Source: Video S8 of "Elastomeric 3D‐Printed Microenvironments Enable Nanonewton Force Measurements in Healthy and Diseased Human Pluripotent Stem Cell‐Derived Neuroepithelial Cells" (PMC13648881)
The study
The authors 3D-print soft elastomer (IP-PDMS) scaffolds by two-photon polymerization, thin the suspended beams by wet etching, and culture human iPSC-derived neuroepithelial stem cells on them, from healthy controls or donors with TSC2 mutations. Beam shape is used to study cell forces.

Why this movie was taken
It is part of the live confocal time-lapse of scaffolds with cells. Only blue is visible: intrinsic autofluorescence of the printed material, showing pillars, the beams between them (about 70 µm long) and short micropillars on a pedestal. Actin in the cells was labelled with SPY650-FastAct (red in the paper), but no red is seen in the supplied frames, so cells are not directly shown. The view appears to be an oblique 3D rendering of z-stacks. The cell line and genotype are not stated. Stacks were taken over 64 h: every 4 h for 16 h, every 2 h for 28 h, then every 4 h for 20 h. The printed clock and scale bar label are too small to read reliably.

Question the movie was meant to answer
Do the shape and position of the beams change during culture with cells, and if so, which beams and when?

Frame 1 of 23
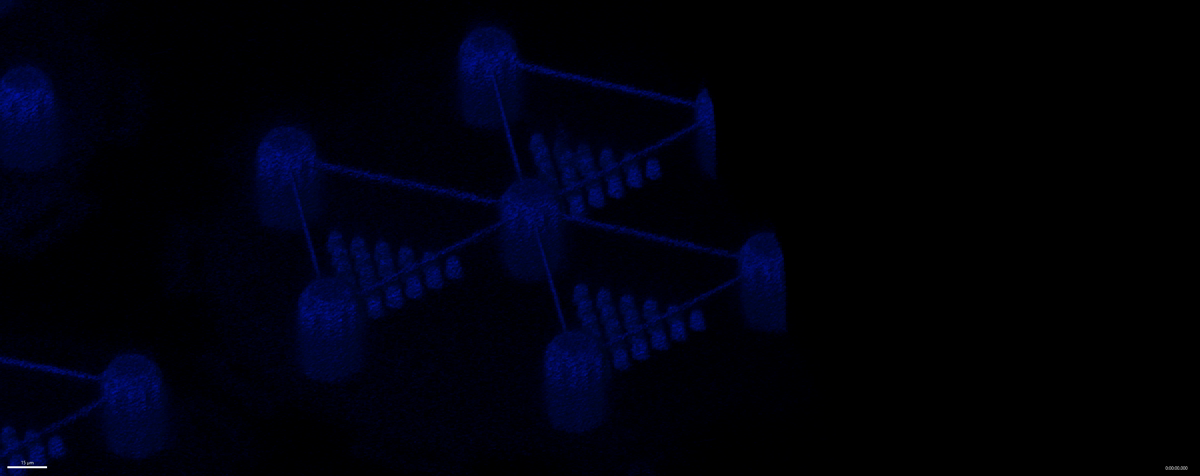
Neuroepithelial stem cells grip their surroundings through integrin adhesions and each other through cadherin junctions, and actomyosin contraction pulls on both. The scaffold is built to make that pulling visible: stout pillars anchor thin suspended elastomer beams, joined here into triangles that share a central pillar, with short micropillars on the floor of each triangle. A cell or cluster spanning a beam and its neighbours should bow the beam toward the side of greater net pull, while balanced forces would leave it straight. In other work, TSC2 loss overactivates mTORC1 and, in mouse fibroblasts, raises RhoA activity and leaves abundant stress fibres [PMC4216017], so patient cells might load the beams differently. This movie's genotype is not given, so it cannot test that alone.

At the start, the beams show no sign of a sustained sideways load. Each runs nearly straight between its pillars, and the pillars stand upright over regular micropillar rows. This movie shows only scaffold autofluorescence, but the companion rendering with the actin label (Video S7, same view and clock) shows just scattered actin-positive specks and no cell spanning a gap. Few cells touching the beams is therefore the likeliest reason they are straight. These beams are the reference for any later bending.

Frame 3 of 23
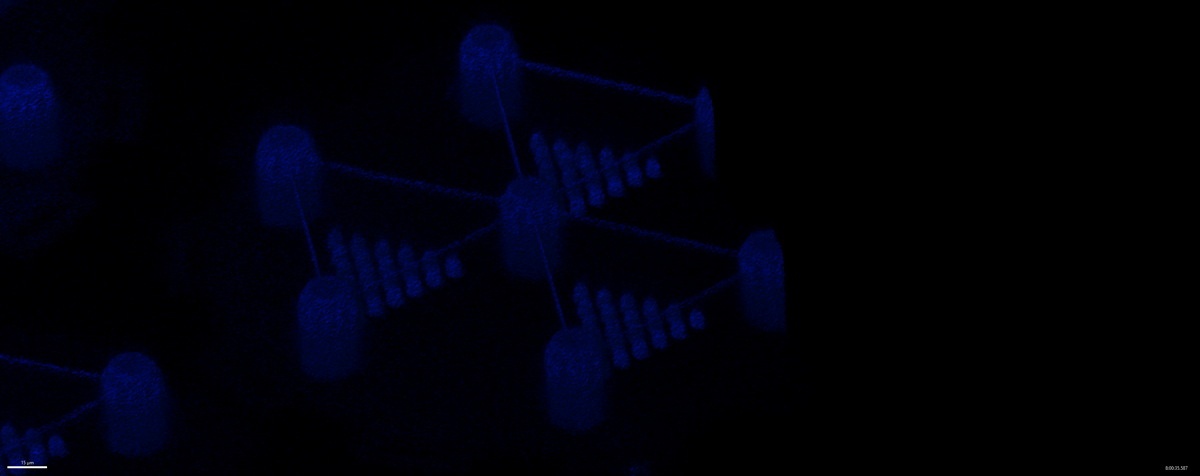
Over these first eight hours, the neuroepithelial cells leave no readable sideways load on the scaffold, although at least one has arrived. Every beam still runs nearly straight between upright pillars, and the small shift shared by the whole structure is drift, because a cellular pull would move one beam relative to its anchors. In the companion actin movie of the same view (Video S7), a cell caps the left outer pillar by 4 h and reaches along the start of the long beam to the central pillar by 8 h. That beam still departs from straight by no more than about 0.3 µm in the matching top view (Video S4), close to what can be measured. The cell has probably not yet matured the adhesions and contractile actin needed to bend a beam, or it pulls mainly along the beam. The other beams carry no spread cell, which explains their straightness more simply.

The beams do become fainter, most clearly those crossing in front of the micropillars, yet their paths between the pillars are kept. Bleaching of the elastomer's autofluorescence, or a change in focus or illumination, probably explains this, so it should not be read as thinning, breakage or cell coverage.

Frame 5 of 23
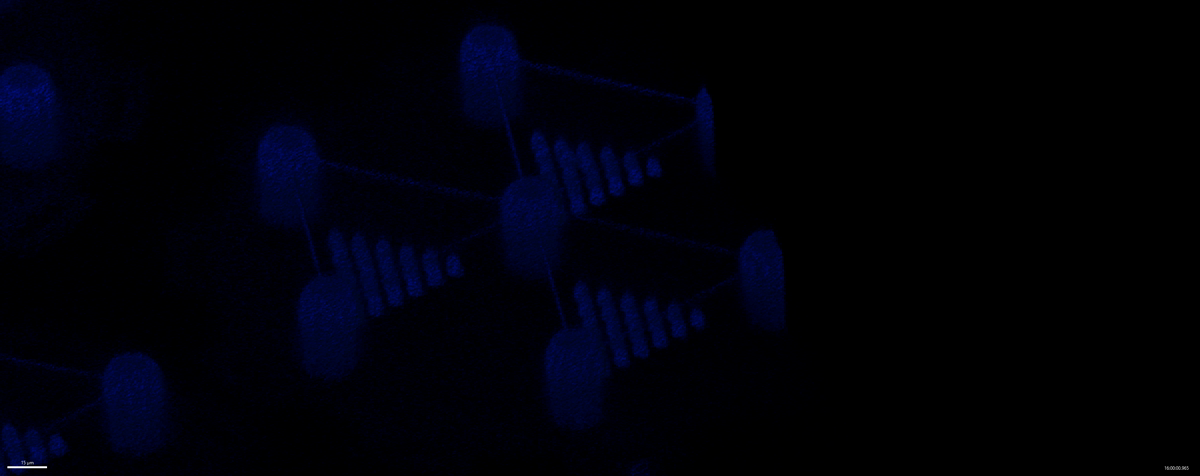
By about 16 h, the neuroepithelial cells still show no net pull that clearly bends the scaffold. The traceable beams keep nearly straight paths and the pillars hold their spacing. In the companion actin movie (Video S7), one cell sits in the corner at the left outer pillar: an actin arc follows the long beam to the central pillar at 12 h, and by 16 h actin also lies along the short outer beam. The long beam may lean inward by about 0.4 µm in the top view (Video S4), but the signal is weak and the short beam is straight. This cell has therefore attached to both beams before it bends either clearly. A force directed mainly along the beams, or one still too weak, would explain that; most other beams have no spread cell on them.

The beams' autofluorescence keeps fading, and their stretches across the micropillars are now almost lost, while the bulkier pillars dim less. The actin signal weakens over the same hours, so a shared loss of focus or detection is at least as likely as bleaching of the elastomer. Small bends in the faint beams could be missed, and the fading itself is not evidence of cell action.

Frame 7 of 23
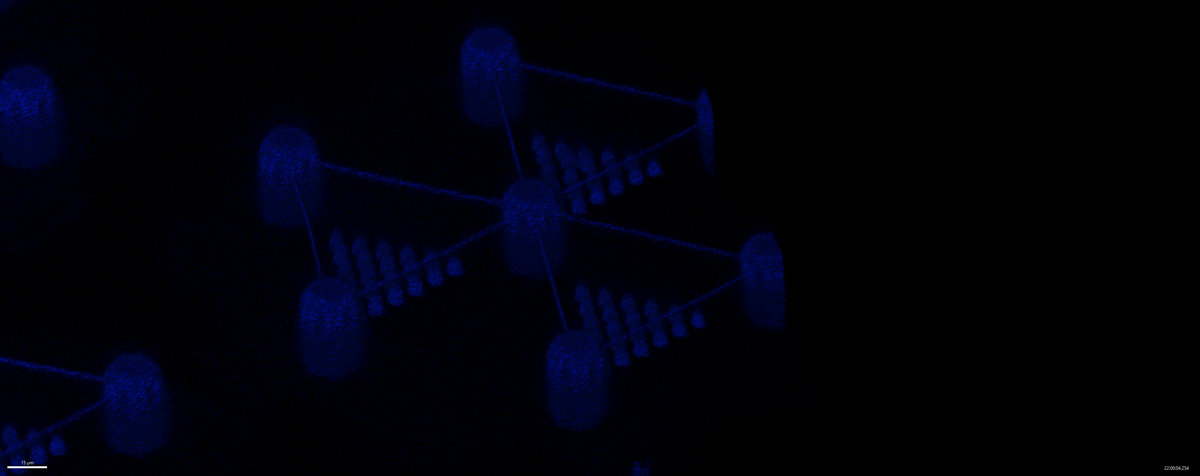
Between 16 and 22 h, the neuroepithelial cells probably make their first readable pull: the short outer beam of the left triangle bows inward. It is straight at 16 h, bowed by about 0.9 µm at 20 h and still bowed at 22 h, while its pillars hold their spacing and the matching steep beams of the other triangles stay straight. The top view (Video S4) shows the same inward shift, so it is not merely sagging. In the companion actin movie (Video S7), a cell at 22 h fills the corner between this beam and the long beam to the central pillar, and its edge ends in a pointed attachment partway along the bowed beam. A cell contracting actomyosin between two beams it grips through integrins would bend them this way. The long beam bows only slightly, and the beams that cross the micropillars run essentially straight.

Beams and pillars stay dim at 20 h and brighten together at 22 h, and the actin signal returns at the same step. Irreversible bleaching cannot be the main cause of the fading. The step coincides with the switch to 2-hourly stacks, so reset focus or illumination is the probable reason.

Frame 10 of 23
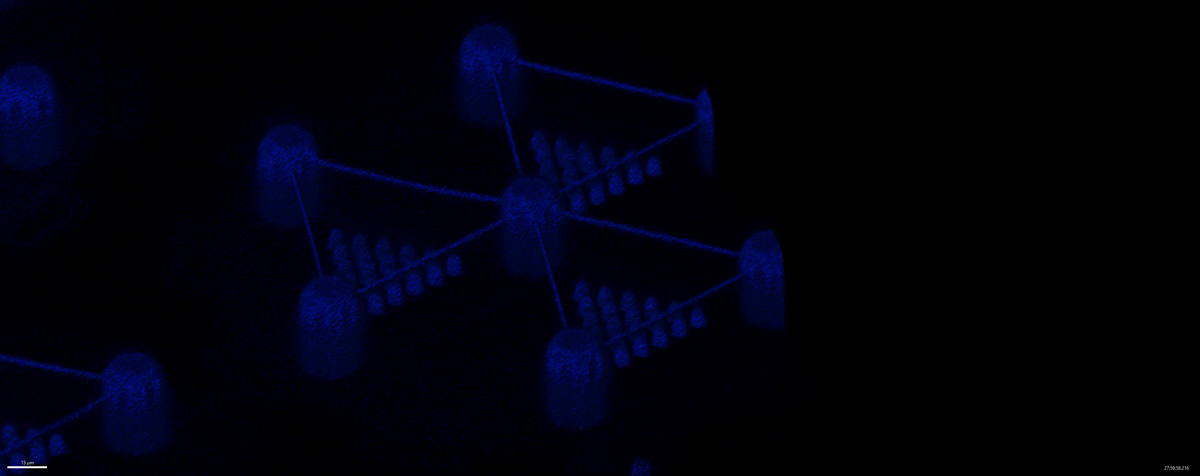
Between 22 and 28 h, the neuroepithelial cell in the left triangle's upper corner probably keeps pulling, but the load shifts between its two beams. The short outer beam stays bowed inward by about 0.9 µm until 26 h and eases to about half that at 28 h. The long beam joining the left outer pillar to the central one bows toward the micropillars, and this grows, roughly doubling in this view by 28 h. Its sideways shift in the top view (Video S4) stays near 0.5 µm without a steady rise, so part of the growing bow is probably downward. In the companion actin movie (Video S7), the cell spans the corner throughout, and by 28 h its lower attachment lies nearer the foot of the short beam. A pull close to a pillar bends a beam less, which could explain the easing without a drop in contraction. The beams of the right-hand triangles remain straight.

The scaffold signal hardly changes from 22 to 26 h and jumps at 28 h, most strongly in the beams, without a change in sampling interval. The actin signal jumps too, so a focus or illumination change is more likely than beam thickening.

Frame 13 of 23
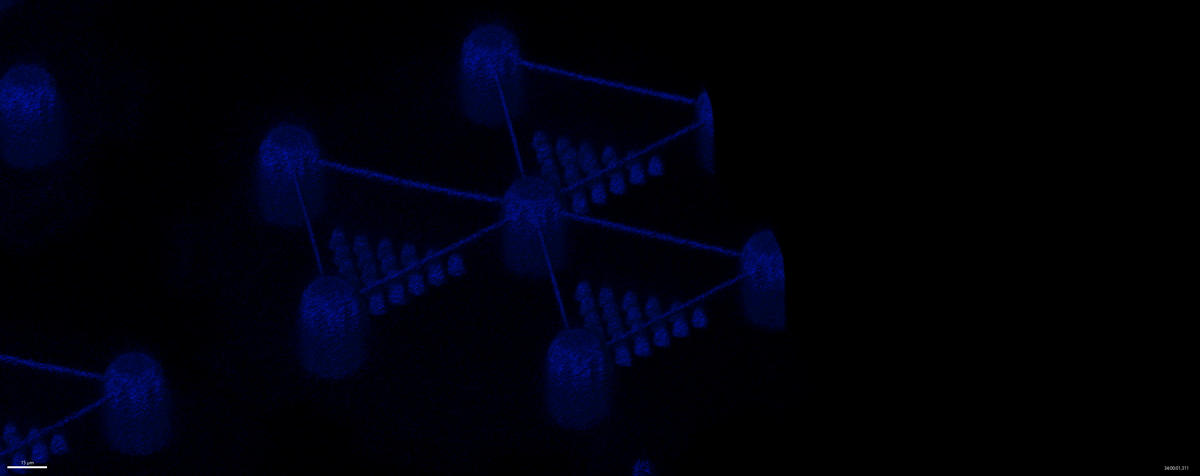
Between 28 and 34 h, the neuroepithelial cells probably ease their pull in the left triangle and make a first brief pull in the upper one. The bow of the long beam between the left outer and central pillars lessens until about 32 h, but a slight curve remains at 34 h, so the recovery is partial. The short outer beam also stays close to straight. In the upper triangle, the long beam from the top pillar and the steep beam from that pillar to the central one both bow inward at 32 h, by about 0.4 to 0.5 µm in the top view (Video S4), after being straight at 30 h. By 34 h both have eased.

The companion actin movie (Video S7) shows a cell spread from the top pillar across the space between these two beams at 32 h, and less actin between them at 34 h. That match makes actomyosin tension across the corner the probable cause. The left cell is still attached while its beams ease, so it has lowered its tension or redirected its pull rather than left. Bending and recovery within two hours suit elastic elastomer. The lower right triangle's beams show no load.

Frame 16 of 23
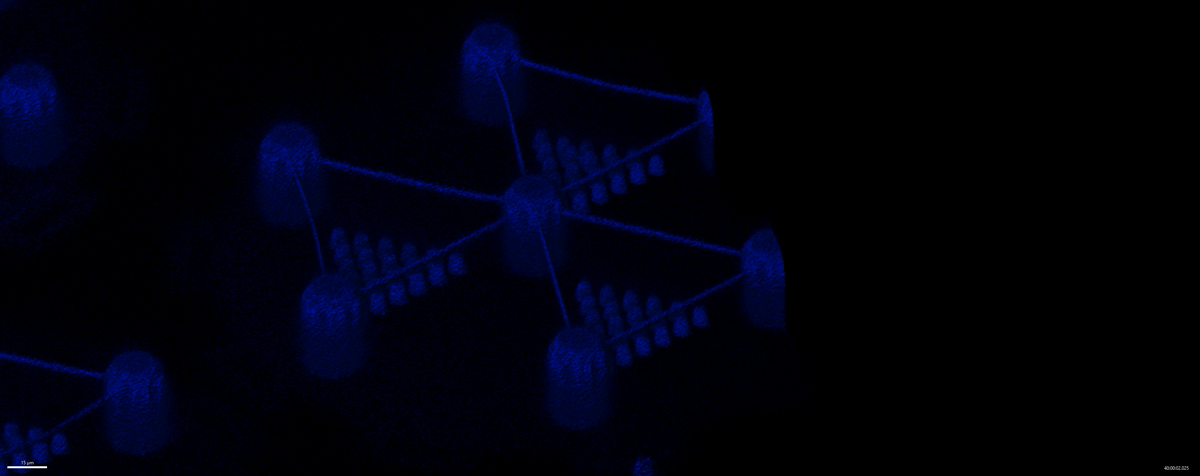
Between 34 and 40 h, the neuroepithelial cells probably pull two triangles inward, one after the other. In the left triangle, the short outer beam is nearly straight at 36 h, then sharply bowed by 38 h and still bowed at 40 h, by about 1.2 to 1.4 µm. In the upper triangle, the long beam from the top pillar to the cut-off pillar and the steep beam from that same pillar to the central one show no inward bend at 38 h, then both curve toward the interior at 40 h.

The actin label in the companion movie (Video S7) places cells where the load appears. At 38 h the left cell's taut edge meets the short beam where it bends most, and at 40 h a cell lies between the two upper beams. Cells bridging beams at a shared corner, contracting their actomyosin through integrin adhesions, would draw both beams inward like this. The top view (Video S4) shows the sideways shift directly, so sagging alone cannot explain it. The lower right triangle's beams stay straight although a cell stretches beside its long beam at 40 h, so a cell nearby is not enough; its pull may run along the beam. The pillars hold their spacing, so the thin beams yield first.

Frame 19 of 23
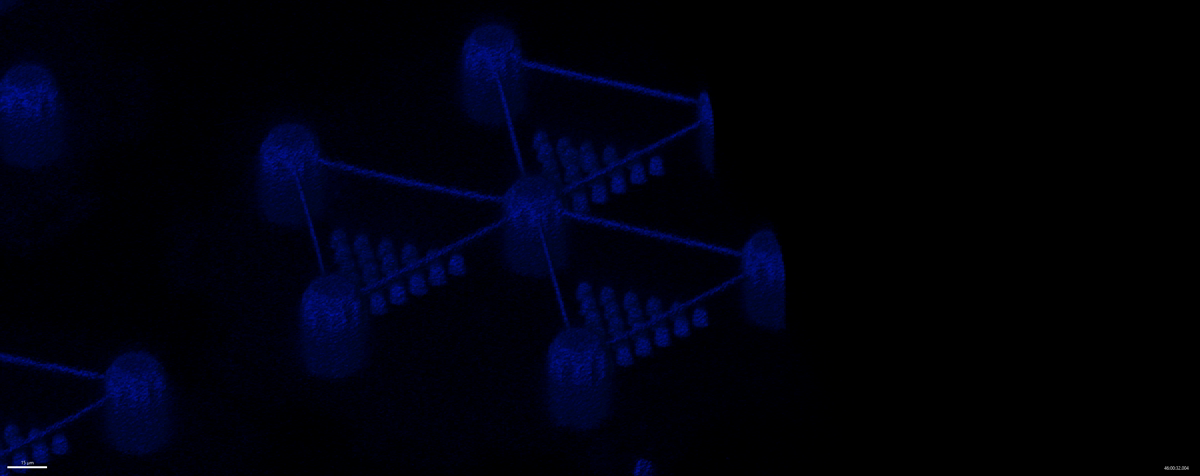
Between 40 and 46 h, the neuroepithelial cells probably pull hardest on the upper triangle and then let go of both its beams together, while the left triangle unloads earlier. In the left triangle, the short outer beam's bow falls from about 1.4 to 0.4 µm by 42 h. In the upper triangle the bend first grows: the long beam reaches about 2 µm at 42 to 44 h, and the steep beam to the central pillar about 1.4 µm at 42 h and 0.9 µm at 44 h. By 46 h both are straight, between pillars that hold their spacing.

This shared rise and recovery supports one contractile bridge between the two beams. In the companion actin movie (Video S7), a cell sheet fills the triangle from beam to beam at 42 h, actin fibres still fan across it at 44 h, and by 46 h this bridge has largely gone, with actin left along the long beam and outside the steep one. Detachment or loss of tension in that bridge would release both beams at once. The left cell still touches its short beam after the bow falls, so there the pull dropped or shifted without the cell leaving. Recovery within one interval fits elastic elastomer losing its load.

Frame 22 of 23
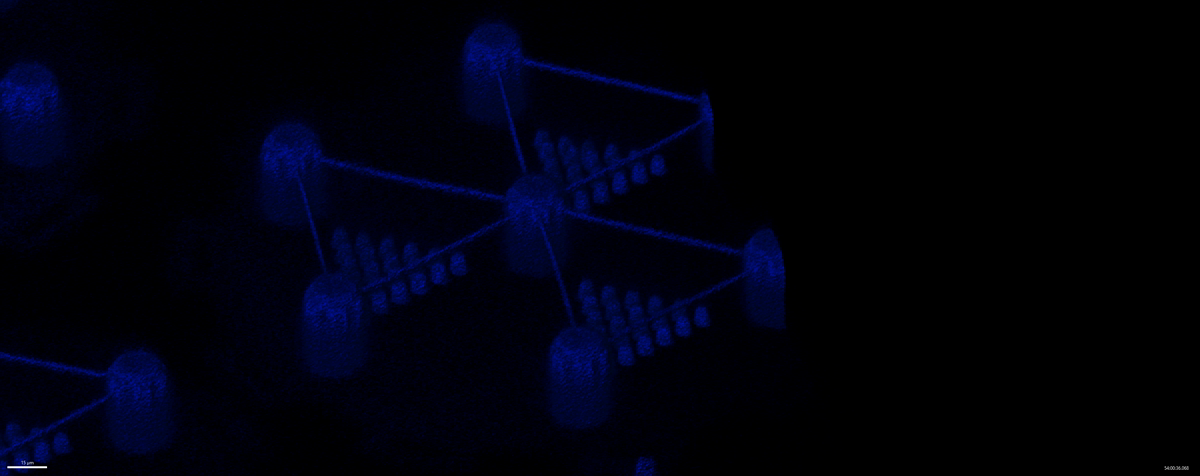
Between 46 and 54 h, the neuroepithelial cells probably shift their pull to new sides and a new triangle, with smaller bends than the upper pair showed at 42 to 44 h. The steep beam between the top and central pillars now bows the opposite way, out of the upper triangle, by about 0.6 µm at 48 to 50 h, and is straight again at 54 h. In the lower right triangle, the steep beam from the central to the lower pillar bows inward at 54 h, by about 0.8 µm. The top view (Video S4) also shows the beam from the lower to the right-hand pillar drawn inward by 54 h, and the beams flanking the gap between the upper and lower right triangles drawn slightly toward that gap at different times. The upper long beam stays nearly straight.

In the companion actin movie (Video S7), actin gathers outside the upper steep beam, a cell spans that gap, and at 54 h an actin arc ends on the bowed lower steep beam, with another cell across the corner at the lower pillar. A beam that bends one way, recovers and bends the other argues for changing cell pulls rather than permanent stretching or softening. The step to 54 h is 4 h, so brief pulls there could be missed.

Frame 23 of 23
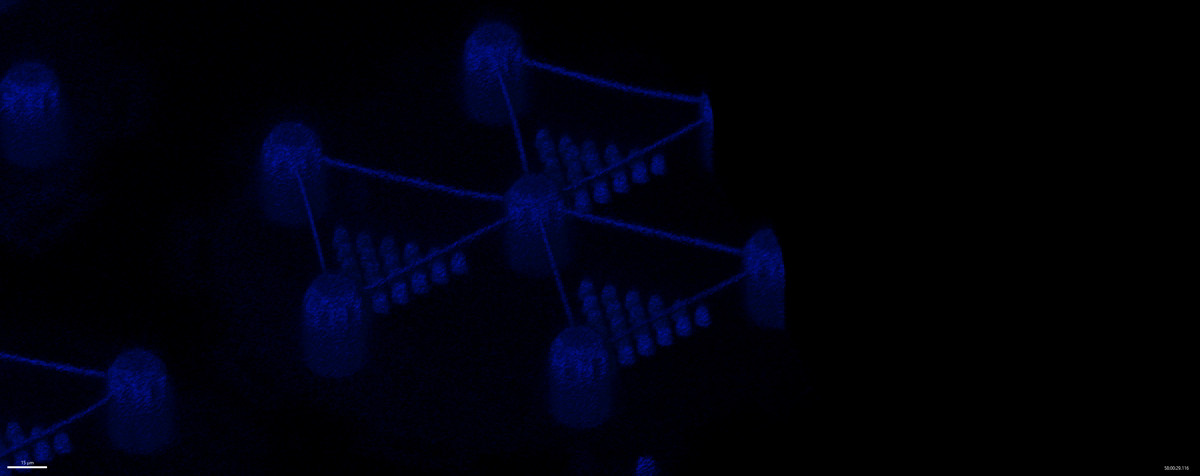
At 58 h, the last stack, the neuroepithelial cells probably load the upper triangle again. The long beam between the top and cut-off pillars and the steep beam from the top to the central pillar both bow inward, by about 1 µm each in the top view (Video S4), after being straight at 54 h. The long beam from the left outer to the central pillar keeps only a slight bow that has not grown. In the lower right triangle, the steep beam has eased, its long beam is straight, and the top view shows the beam from the lower to the right-hand pillar still drawn inward. The pillars hold their spacing, so drift or uniform swelling does not explain these selective changes.

The same pair of beams can thus be bent, released and bent again. The companion actin movie (Video S7) shows a thick actin arc running from the steep beam to the long beam at 58 h, which fits renewed actomyosin pulling through integrin adhesions across that corner. The top view shows the shift is inward, although some downward bending may add to it here. No contraction inhibitor is used and no later stack follows, so the force itself is still inferred and its persistence is unknown.

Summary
Neuroepithelial cells grip elastomer through integrin adhesions and pull with actomyosin. Because stout pillars anchor thin beams, an unbalanced pull should bend a beam while its pillars stay put, and the beam should spring back when the pull ends. This movie shows only the scaffold; the same field with actin (Video S7) and from above (Video S4) tells where the cells are and whether bends are sideways.

From 0 to 16 h the beams stayed nearly straight, although a cell had reached the left outer pillar. At 20–26 h the short outer beam of the left triangle bowed inward by about 0.9 µm. The upper long and steep beams bowed briefly at 32 h. The left short beam bent again at 38–40 h, and the upper pair from 40 h, most strongly at 42–44 h (about 2 µm in the long beam), both straight by 46 h. At 48–50 h the upper steep beam bowed outward; at 54 h lower right beams bowed inward; at 58 h the upper pair bowed inward again. The pillars kept their spacing. Actin-rich cells lay at the beams that bent most, so transient cell pulling on elastic beams is the probable cause. Autofluorescence changes, shared by the actin signal early on, probably reflect imaging conditions.

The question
Yes, several beams change shape and position during culture, and most recover. The left short beam bent at 20–26 h (frames 6–9), easing by 28–30 h, and at 38–40 h (frames 15–16). The upper long and steep beams bent at 32 h (frame 12), 40–44 h (frames 16–18) and 58 h (frame 23), and the steep beam bent the other way at 48–50 h (frames 20–21). The lower right steep beam bent at 54 h (frame 22). The left long beam changed only slightly. The printed clock runs from 0 to 58 h: every 4 h to 20 h, every 2 h to 50 h, then every 4 h. Cell causation is supported by matching actin, but there is no inhibitor or cell-free control here, and sampling misses brief events.

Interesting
1. The upper pair bends, recovers and bends again, and its steep beam also bends the opposite way. Cells could be pulling in episodes as bridges form, detach and re-form on either side. I am confident of the repeats and fairly sure of the cause. Imaging actin every few minutes, with myosin inhibition and a cell-free scaffold, would test this.

2. The two upper beams load together and are both free at 46 h, as an actin sheet between them is lost, while the left short beam eases by 42 h with its cell still attached. This could mean whole-bridge release in one place and a drop or shift of tension in the other. I am fairly sure of the order, within 2 h steps. Labelled paxillin and actin, or laser cutting of the bridge, would separate these.

3. A cell beside a beam need not bend it: at 40 h a cell stretches along the lower right long beam, which stays straight, and that triangle shows clear bends only by 54 h. Pull direction and attachment point may matter more than cell presence, though differences in beam stiffness could contribute. Mapping adhesions, measuring each beam's stiffness and then removing the cells would test it.

